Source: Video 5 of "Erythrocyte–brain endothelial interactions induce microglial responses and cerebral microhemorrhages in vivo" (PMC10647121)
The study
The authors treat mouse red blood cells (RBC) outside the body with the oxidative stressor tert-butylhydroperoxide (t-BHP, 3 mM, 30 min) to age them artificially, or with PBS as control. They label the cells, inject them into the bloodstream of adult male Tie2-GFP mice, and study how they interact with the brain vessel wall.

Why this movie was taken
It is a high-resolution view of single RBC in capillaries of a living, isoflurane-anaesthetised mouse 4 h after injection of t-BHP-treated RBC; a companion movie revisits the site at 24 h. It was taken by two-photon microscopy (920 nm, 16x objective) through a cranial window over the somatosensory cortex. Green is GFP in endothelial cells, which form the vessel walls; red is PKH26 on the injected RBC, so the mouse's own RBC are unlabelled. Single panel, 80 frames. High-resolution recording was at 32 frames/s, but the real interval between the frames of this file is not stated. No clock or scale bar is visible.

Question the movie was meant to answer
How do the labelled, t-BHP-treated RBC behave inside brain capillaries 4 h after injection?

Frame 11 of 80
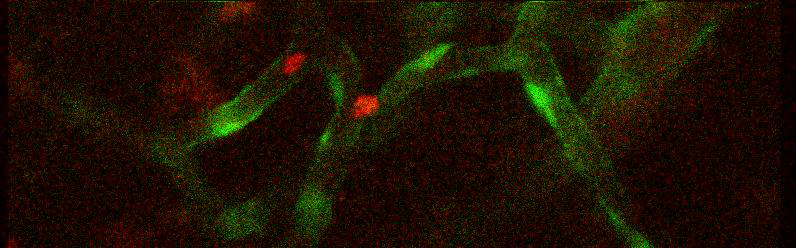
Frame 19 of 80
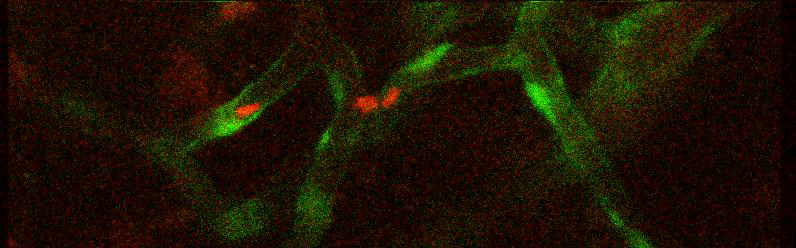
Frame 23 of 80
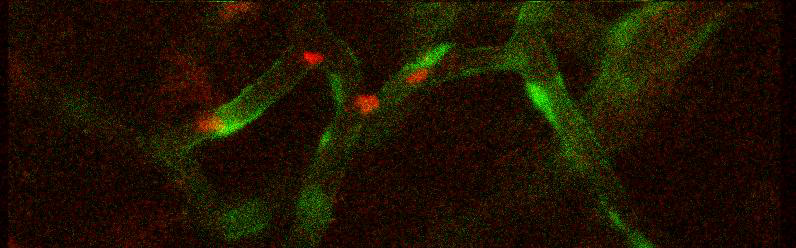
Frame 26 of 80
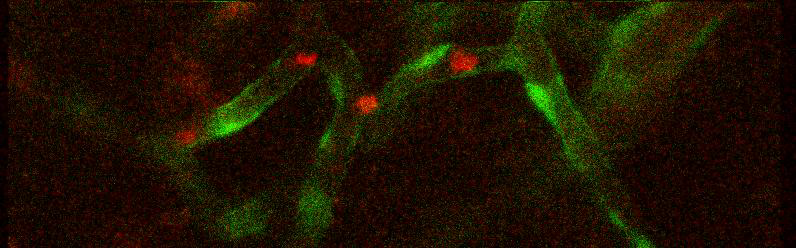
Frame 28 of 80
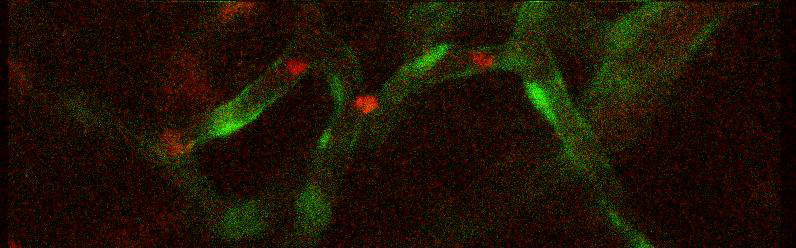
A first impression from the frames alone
Treated RBC crawl although they span only about half of the visible vessel width. Seen: in the close-ups the second and third RBC leave a clear gap between themselves and at least one GFP-outlined wall, for example at frames 14 and 36 to 38, yet they move slowly and the second halts. Inference: simple wedging cannot explain slowness here, and the single-file, tight-fit picture in the notes does not suit this limb. Either flow is weak, the wall holds the cells, or unlabelled host cells fill the gap. The cells may also be unusually small or rounded, since oxidative damage can cause membrane loss. Apparent width depends on focus and orientation.

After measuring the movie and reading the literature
Slow red cells leave a gap, like controls
Two treated red cells moved slowly through a brain capillary while filling only part of its visible width, but untreated cells of the same size leave a similar gap and usually pass fast, so the gap is ordinary and the cause of the slowness, probably weak local flow, was not tested.

Limits first. The tests that would settle the cause (plasma dye, depth stacks, host-cell tracking) cannot be run on these files. The host-cell shadow test was uninformative, and a test for flow changes shared between vessels did not support them (p = 0.16, 0.65, 0.05).

What is seen: two of two labelled red cells passing down this limb leave a visible gap to at least one wall. The first fills 0.38-0.50 of the distance between GFP walls; the second 0.46-0.75, close to one wall. They average 8.9 and 5.4 px/frame, and each halts once in the limb, at frames 16-19 and 48-52, the latter after the reader's window. Drift is at most 1 px.

The gap is ordinary. PBS-treated cells in Videos 1 and 2 have the same median width (14 px), and fill 0.54-0.55 of the outer GFP width; the treated cells fill 0.32 and 0.48, in a wider vessel (32 against 24-25 px). A disc seen edge-on looks narrow in one plane (established knowledge), so the gap does not show that the cells are small, and does not exclude wedging in depth.

The gap does not go with slowness either. In the PBS vessels the red pattern moves about 48-60 px/frame. At 24 h one treated cell of similar width crosses this same limb at 37-54 px/frame. If frame intervals are equal, which is not stated, local flow is the simplest thing to have changed. The cell's route also differed: it entered from the right limb, not the top stalk.

Evidence against a pure flow account: speeds of neighbouring cells are only weakly related. One pair of halts overlaps, but that neighbour had just left the stalled cell and halted twice more alone. Brief wall contact thus remains possible. So does narrowing at the GFP-bright swelling, probably a cell body, where both limb halts occur; nuclei can protrude into capillary lumens (PMC10503221). But only 2 of 7 slow sites are at that swelling, and three PBS cells also park in Video 1, for 60, 43 and 31 frames, the last at a bright swelling.

The paper's legend already says some RBC flow slowly here, and Fig. 1E plots lower velocity. Figs. S1 and S2 could not be viewed. Slow branches also follow from network topology (PMC6750893).

Verdict: observation confirmed for 2 cells in 1 limb. Weak flow is the best inference (about 60%); small cells are not supported. Low interest.

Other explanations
Transient wall contact or adhesion (about 20%). For: B keeps 1-4 px from one wall; both cells halt in the limb; halts are not clearly shared between vessels. Against: A is slow with gaps on both sides, and the 24 h cell does not stop. It would not be specific to treated cells: 3 PBS sites in Video 1 hold a parked labelled cell for 60, 43 and 31 frames, and the paper's own legend says control RBC can stall temporarily.

Narrowing hidden from view: nucleus, endothelial surface layer, or a disc broad in depth (about 15%). For: A's and B's limb halts are within or just past the GFP-bright swelling, and one focal plane does not show depth. Against: 2 of 7 slow sites examined are at this bright swelling (local GFP above 100); the other 5 (fork, corner and three neighbour-cell sites) have 34-53. A cell of similar width passes fast at 24 h. The reader's 'simple wedging cannot explain' is therefore too strong.

Host RBC ahead slowing the file: compatible with weak flow; untested.

Unusually small or rounded treated cells (about 3%). Against: same width as PBS cells, assuming equal zoom; A is elongated, not round.

Artefact of display or channel mixing (about 2%): the gap is visible in raw frames.

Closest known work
Nearest: PMC10647121 (source, opened in passages). Same movie; it states the slow flow and plots lower velocity. Left over: the cell-to-wall ratio, which PBS cells share, so nothing of substance is new.

PMC10503221 (opened, passages): mouse cortical capillary lumens ~2-5 um against RBC ~6 um; endothelial nuclei can protrude into the lumen and could raise resistance. Same vessel type; fixed tissue, no RBC motion.

PMC6750893 (opened, passages): RBC velocity is heterogeneous across the mouse cortical capillary bed because of topology. No treated cells, no gap measure.

PMC12081204 (opened, passages): single-file capillary RBC velocities in mice fall in two of three animals after subarachnoid haemorrhage. Different insult.

PMC8365766 (opened, passages): brain endothelial uptake of oxidised RBC; no cell-size data in the passages found.

PMC5681636 (abstract in search only, not opened): margination of stiffened RBC in vivo.

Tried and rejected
Shared-flow test between vessels: not supported (p = 0.16, 0.65, 0.05); the earlier use of one overlapping halt as support is withdrawn. Halts as a feature of the swelling: 2 of 7 sites. Treated-only pausing: contradicted by 3 parked PBS sites in Video 1; none of 4+ frames was detected in Video 2. Host-RBC shadows: limb peak z = 2.9, but controls and other vessels 1.7-3.3, no conclusion. Red haze as lumen marker: weak and contaminated. GFP walls at frames 43-51: detector fails. Speed in um/s: not claimed, since the file's frame interval is unknown.

